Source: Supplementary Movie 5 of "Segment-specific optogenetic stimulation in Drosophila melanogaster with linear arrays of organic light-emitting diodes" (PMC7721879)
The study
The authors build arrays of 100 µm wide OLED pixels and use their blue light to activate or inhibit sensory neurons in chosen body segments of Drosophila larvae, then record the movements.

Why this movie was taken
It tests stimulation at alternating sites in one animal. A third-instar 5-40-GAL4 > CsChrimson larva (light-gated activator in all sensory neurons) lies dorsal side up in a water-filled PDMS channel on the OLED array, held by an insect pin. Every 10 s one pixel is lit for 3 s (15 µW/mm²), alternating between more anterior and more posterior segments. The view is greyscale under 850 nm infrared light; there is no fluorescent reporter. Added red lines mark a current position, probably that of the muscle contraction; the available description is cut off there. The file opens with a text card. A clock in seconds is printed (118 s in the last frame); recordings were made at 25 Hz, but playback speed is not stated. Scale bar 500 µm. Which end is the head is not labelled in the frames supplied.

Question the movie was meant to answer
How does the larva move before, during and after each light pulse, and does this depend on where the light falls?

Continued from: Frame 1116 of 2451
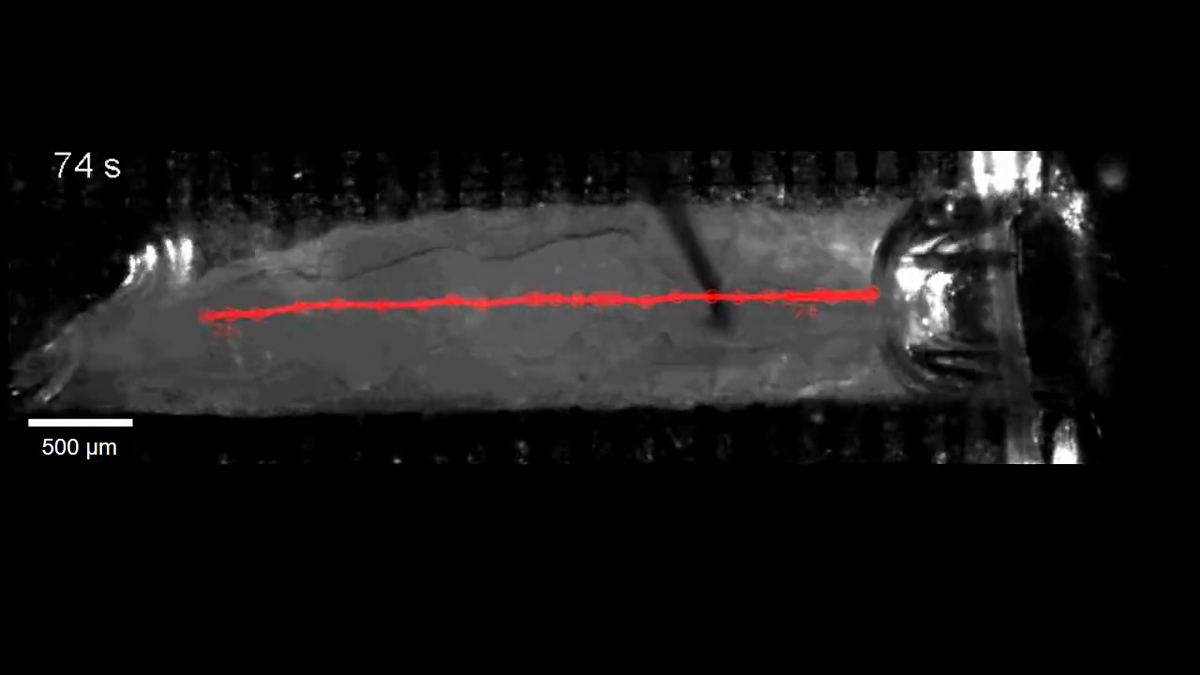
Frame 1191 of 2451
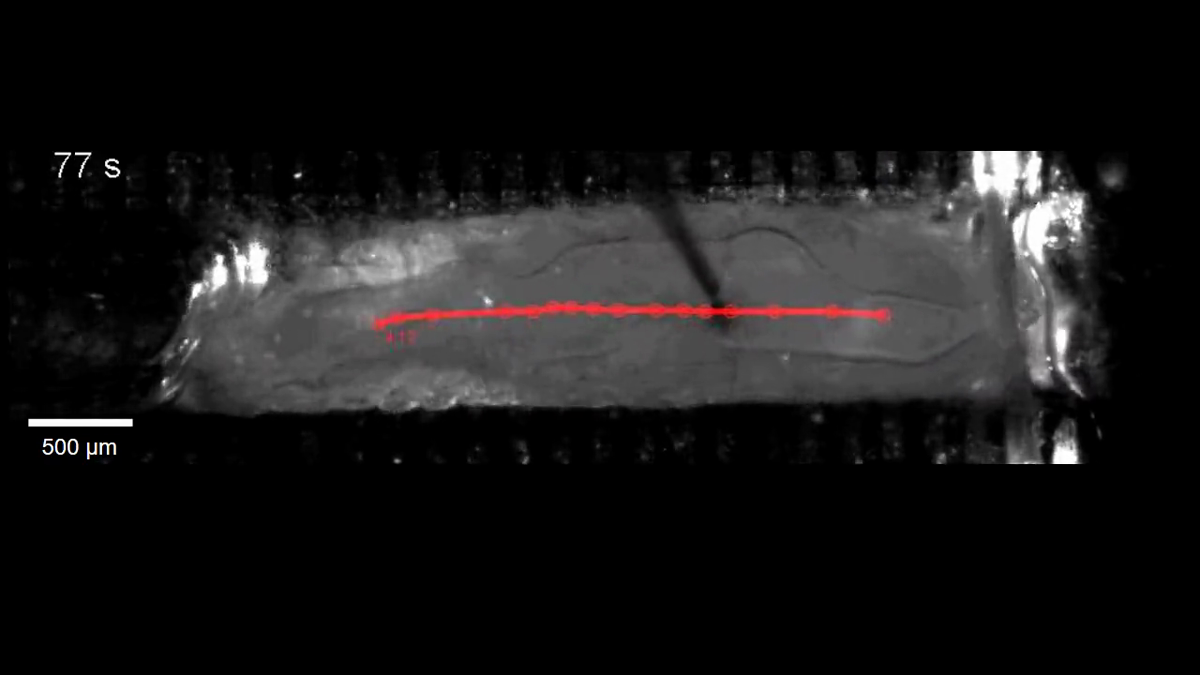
The cord holds the forward crawl state through the dark: waves keep running from tail to head between 74 and 77 s, until well over 3 s after the posterior light ended. They follow each other about every 1.4 s, no slower than during the pulse, so the rhythm does not seem to need continuing sensory drive to keep its pace.

Each cycle begins with tail withdrawal, completed within about 0.5 s, while the head is pushed out of view. As the wave nears and passes the pin, the tail re-extends and the head draws in about 0.7 mm. This opposite, nearly simultaneous motion fits coupling through gut and haemolymph. The contraction itself moves more slowly, at roughly 1.5 mm/s near the pin, as expected for segment-by-segment recruitment.

Track marks crowd at different distances ahead of the pin in successive waves, which weakens my suggestion of a fixed mechanical drag there.

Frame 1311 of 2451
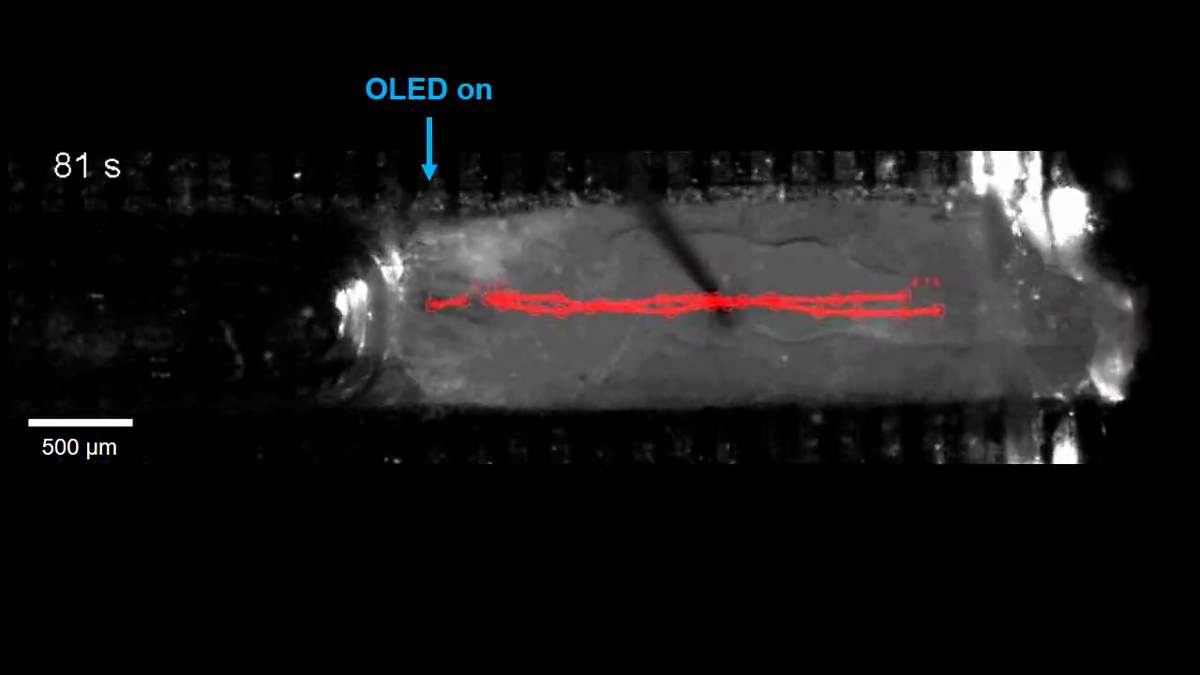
The cord keeps forward crawling until the anterior segments are lit again, then flips to backward, repeating the outcome of the 60 s pulse. Two more waves leave the tail about 1.5 s apart, the same pace as during and just after the posterior pulse. Some 6 s of darkness have therefore not slowed the forward rhythm, which suggests that the central circuit sets its own pace.

The second passes the pin but does not finish. At 80 s, with the light on, its marked contraction has turned around roughly 0.3 mm behind the lit segments and is already heading tailward, while the head has drawn in by about 0.6 mm. By 81 s it has run back near the tail, the tail is being pushed out, and a new wave is starting at the folded head.

The reversal begins mid-body, so the afferents probably halt the forward wave and re-recruit recently active segments in reverse order, without waiting for a fresh start at the head. Both anterior pulses met forward crawling, so the confound with ongoing direction remains.

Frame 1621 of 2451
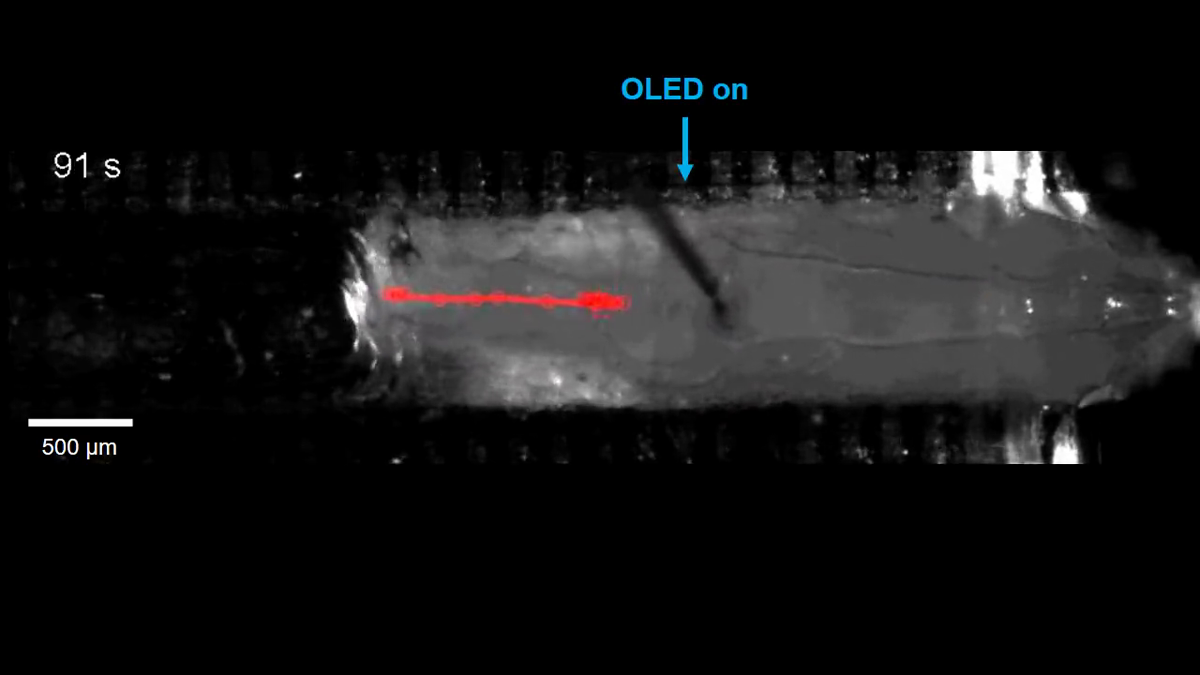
The cord holds the backward state in the dark until light in the middle of the body stops a wave in progress. One wave nears the tail by late 82 s, and three more start at the head at about 83, 85 and 87 s, each running past the pin toward the tail. Each draws the head in and pushes the tail out. As after the 60 s anterior pulse, backward crawling continues for several seconds after the light is gone.

A further wave starts late in the 89th second, after the head has stayed extended for about a second, so the backward rhythm was already slowing slightly before the light. With the mid-body pixel on, this wave advances to about 0.3 mm ahead of the lit segments by late 90 s and stops there; its marks crowd while the tail stays pushed out. The preceding waves passed the pin in the dark, so drag alone is unlikely; the lit afferents probably inhibit recruitment of the next segments, as in the 50 s stall. No forward wave is visible yet, and mid-body light has again met only backward crawling.

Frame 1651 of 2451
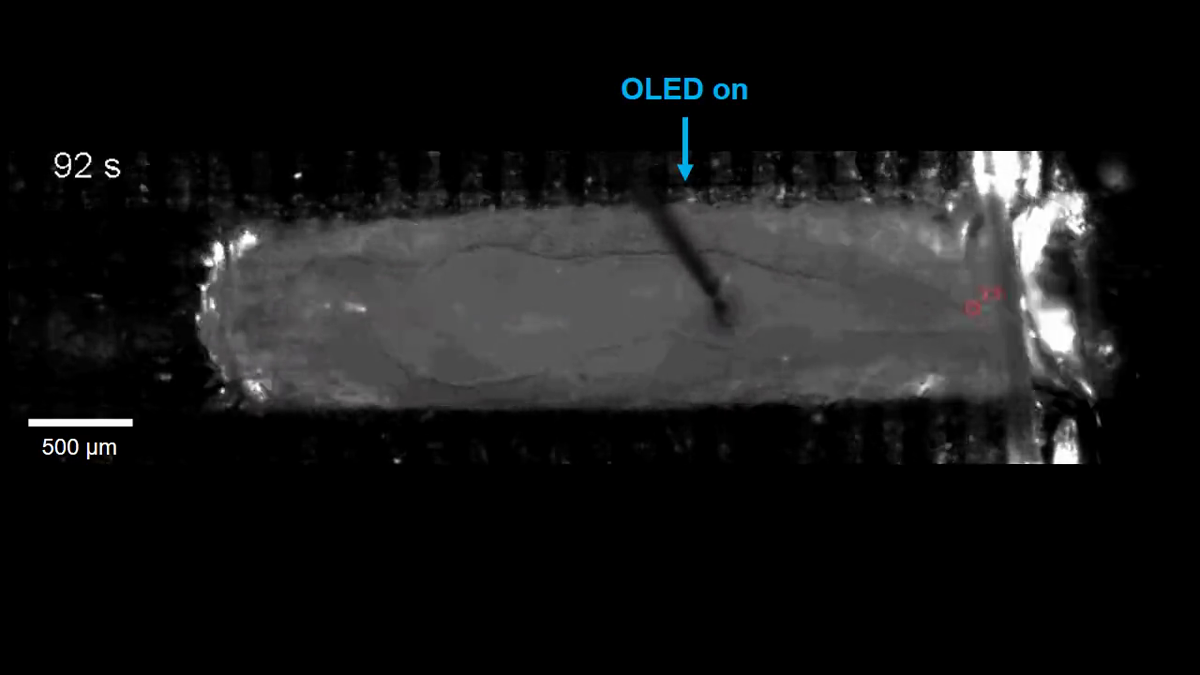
The cord turns the stalled backward wave around and begins forward crawling while the mid-body light is still on. The gathered body wall ahead of the pin, followed by the contraction marks, moves about 1 mm headward while the head re-extends by about 0.7 mm. Part of that displacement is tissue carried by the lengthening head, but the gathering also closes on the head edge and then fades, as expected of a reversed wave finishing anteriorly.

The tail stays extended at first, then pulls in by over 0.8 mm as this contraction nears the head, and a new track starts there. This is the same end-to-end timing as in established forward crawling. The reversal therefore begins mid-body, mirroring the 80 s switch, which suggests the afferents bias the premotor circuits of already active segments toward the opposite sequence, probably with descending help. My last note's block was thus the start of a turnaround. Mid-body light has still met only backward crawling, so the confound with ongoing direction remains.

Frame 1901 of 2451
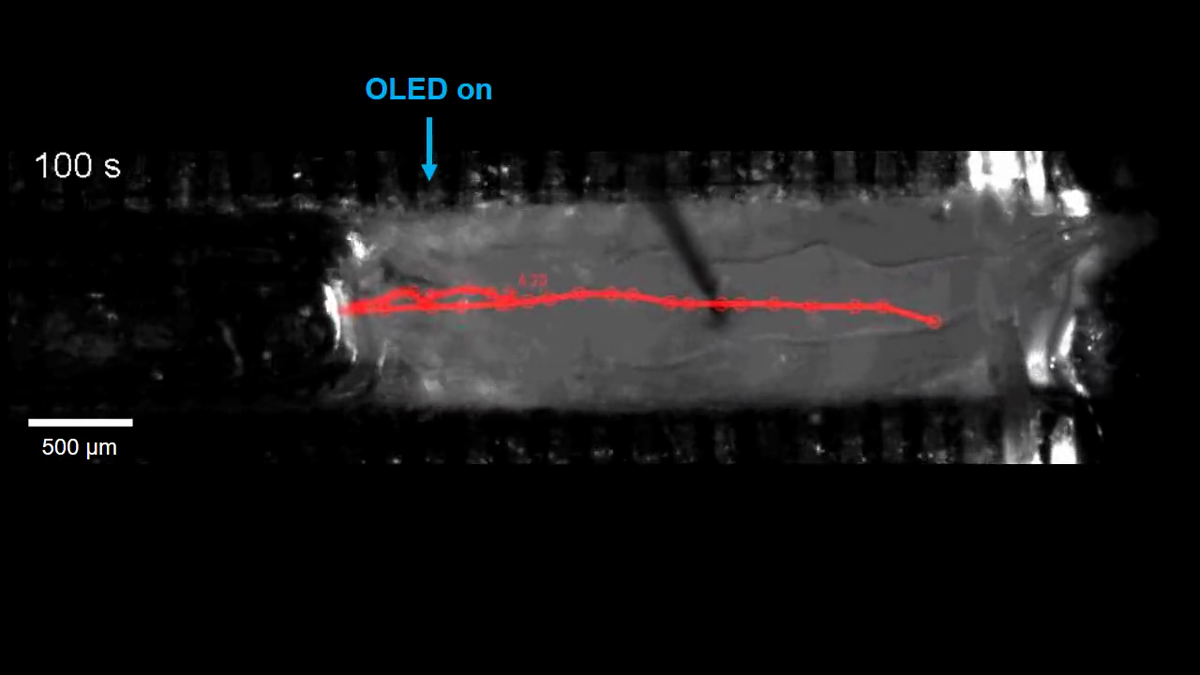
The cord keeps crawling forward for about 7 s after the mid-body pulse, then meets anterior light and appears to turn backward for a third time. Between 93 and 99 s, fresh tail-to-head contraction tracks repeatedly pass the pin, roughly one wave every 1.4 s with no clear slowing in the dark. As after the posterior pulse, the forward state sustains a fast rhythm by itself.

By 100 s, with the anterior pixel on, the head has drawn in by about 0.7 mm relative to 99 s and the tail is being pushed out. The marked contraction had already travelled past the lit site to the head edge as the light came on. It has since doubled back about 0.8 mm and lies behind the lit segments. Unlike the 80 s turnaround, it was not stopped short of the light, so anterior input may act at different wave phases, probably here by re-recruiting head segments as the forward wave ends. Crowded marks near the head suggest brief hesitation. The light has again opposed ongoing forward crawling, so that confound persists.

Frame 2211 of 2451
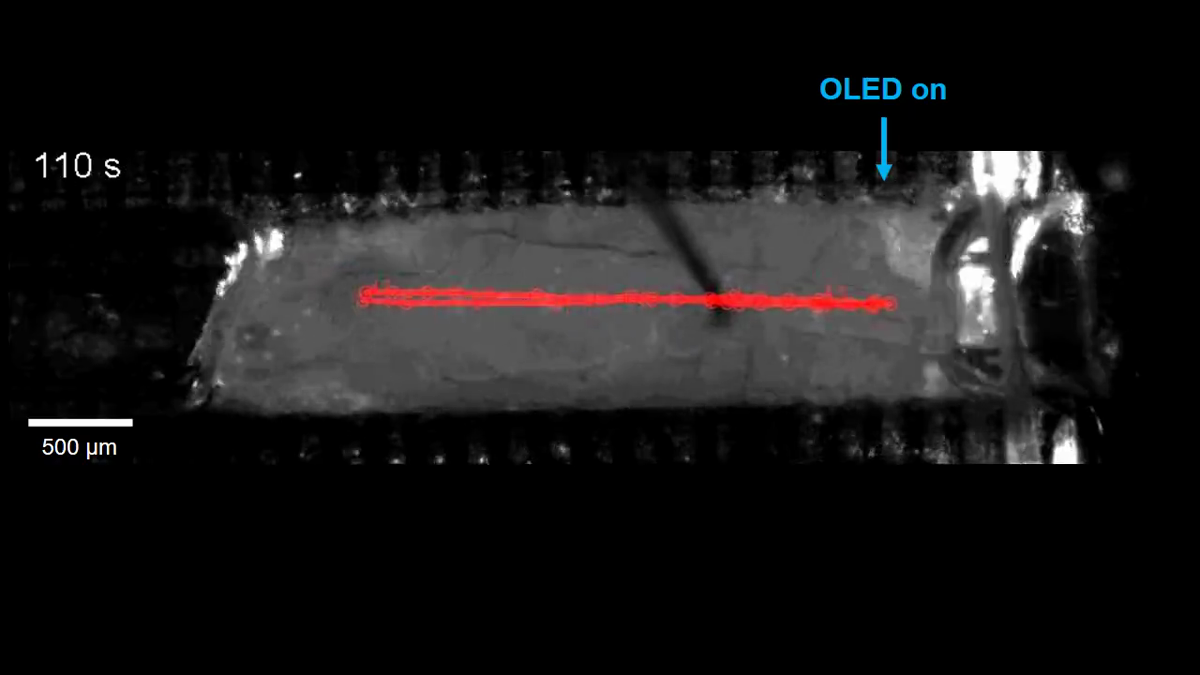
The cord completes its third switch to backward crawling, holds it through the dark, and flips forward under posterior light. The contraction that doubled back at the head hovers ahead of the pin for about a second with the light on, then runs tailward past the pin by 102 s, confirming the turnaround. New head-to-tail waves start late in the 102nd second and again at about 104, 106 and 108 s, roughly one every 2 s or slightly less. The first begins before the light goes off, but the rest need none, so the state again seems to sustain itself.

The last of these waves passes the pin at 109 s and reaches the lit segments just as the posterior pixel comes on at 110 s. There it turns: its mark runs back headward past the pin while the light is on. By late 110 s the tail has drawn in strongly and the head has begun to push out, and a new contraction is leaving the tail. The wave thus reverses at the stimulated segments themselves, about 0.8 mm behind the pin, before the first full forward wave starts. As before, posterior light has met backward crawling, so site and ongoing direction remain confounded.

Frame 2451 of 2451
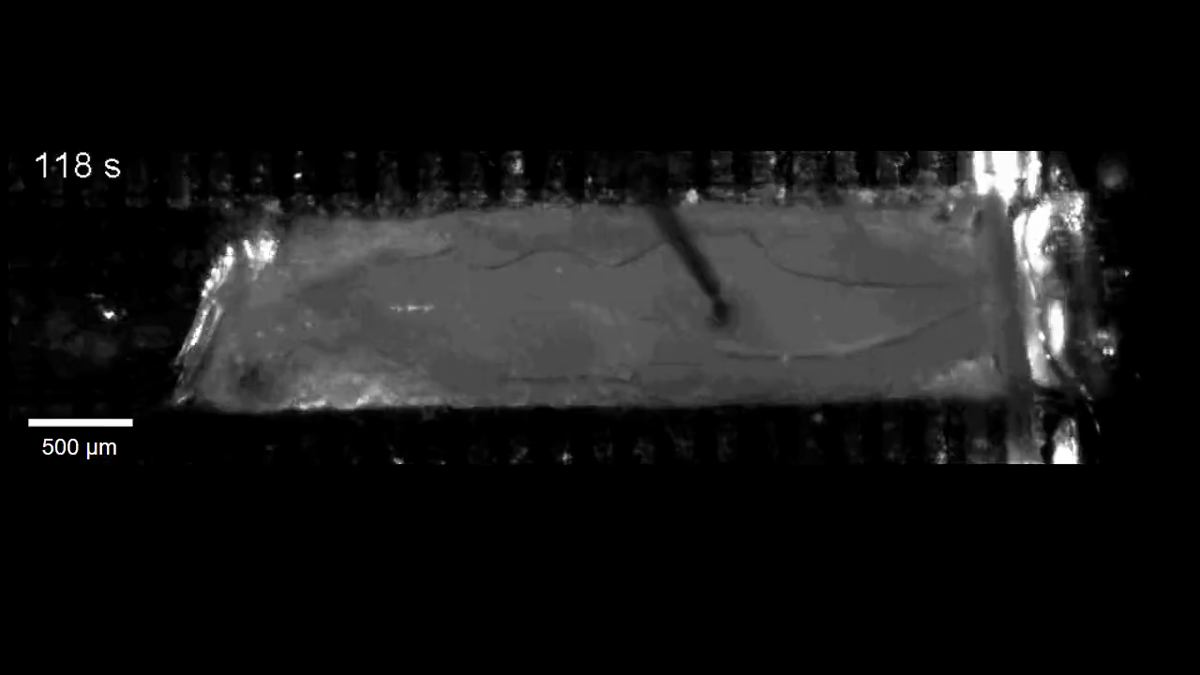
The posterior pulse has switched the cord to forward crawling. Contractions leave the tail in succession from 111 s, the first two with the pixel lit, and several are followed past the pin at 111–116 s. They come roughly every 1.5–1.6 s, and the rhythm outlasts the light, which is off by 113 s. By 117 s the tail is drawn in and the head pushed out again, and by 118 s both have returned, probably one more wave, perhaps slightly slower. No mark follows it, so its direction is inferred.

Across the movie, anterior light gave backward crawling three times, and posterior and mid-body light gave forward crawling twice each. Brief afferent firing probably tips mutually opposed forward and backward circuits into self-sustaining states. Because every pulse opposed the ongoing direction, this larva alone cannot show whether light position sets direction or any strong input simply toggles it; repeated pulses at one site would help.

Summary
Larval crawling is a wave of muscle contraction passed from segment to segment by ventral nerve cord circuits, which sensory neurons can redirect. Here, light on CsChrimson probably depolarised mixed stretch, touch and nociceptive afferents locally. With the mouthpart-like fork as head and the spiracle-like prongs as tail, the pinned larva first crawled backward, one wave about every 2.6 s. Mid-body light at about 50 s stalled a wave and turned it back, then forward waves began. Anterior light at 60 s gave backward crawling; posterior light at 70 s, forward; anterior light at 80 s, backward; mid-body light at 90 s, forward; anterior light at 100 s, backward; and posterior light at 110 s, forward. Each direction outlasted its pulse by several seconds, so the afferents probably tip opposed premotor circuits into self-sustaining states. Head and tail moved together with each wave, as expected if gut and haemolymph transmit force along the body.

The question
The movie answers partly. Before each pulse the larva crawled steadily one way. During light, the running wave halted or doubled back, and the opposite direction appeared; afterwards it persisted in the dark until the next pulse (frames 451–766, 976–1191, 1311, 1621–1651, 1901–2451). Anterior light gave backward crawling three times; mid-body and posterior light gave forward crawling twice each. Seven reversals in seven pulses make chance unlikely. Dependence on site is not proven, because every pulse opposed the ongoing direction. Two comparisons favour it. In the companion movie of a forward-crawling larva (Supplementary Movie 4), light on segment A5 only paused a forward wave, which then resumed, so input does not always toggle direction. Touch-driven Wave interneurons also command backward crawling from anterior segments and forward crawling from posterior ones (PMC12463391). A control larva without CsChrimson is labelled as not responding at the same power (Supplementary Movie 3), so native blue-light sensing is an unlikely cause. This remains one larva, with an inferred head.

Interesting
Waves can reverse in mid-body. At 50, 60, 80 and 90 s they turned 0.2–0.4 mm short of the lit segments, and at 110 s at the lit segments themselves. At 70 s, however, a backward wave was aborted over 1 mm from the light. Local afferents may re-recruit recently active segments in reverse order, with long-range interneurons switching the rest of the cord. I am fairly confident of the turnarounds, less so of the mechanism; calcium imaging of premotor neurons during timed pulses would test it.

Direction has memory. Crawling kept its new direction for about 6–7 s of darkness, suggesting bistable circuits or lasting descending drive. Known mooncrawler descending neurons promote backward and block forward crawling, with no direct mutual inhibition found between the two circuits (PMC6097840), so lasting descending drive is a good candidate for the backward state. Persistence is clear, its source unknown. Varying pulse length, extending darkness and silencing these neurons could separate the options, while repeating one site would test toggling.

Forward waves came faster (about 1.2–1.8 s apart) than backward ones (mostly 1.8–2.6 s), and forward crawling did not clearly slow over the seconds of darkness. Forward circuits may have shorter restart delays, but pinning could contribute. Confidence is moderate; compare unstimulated, unpinned larvae, and isolated cords.

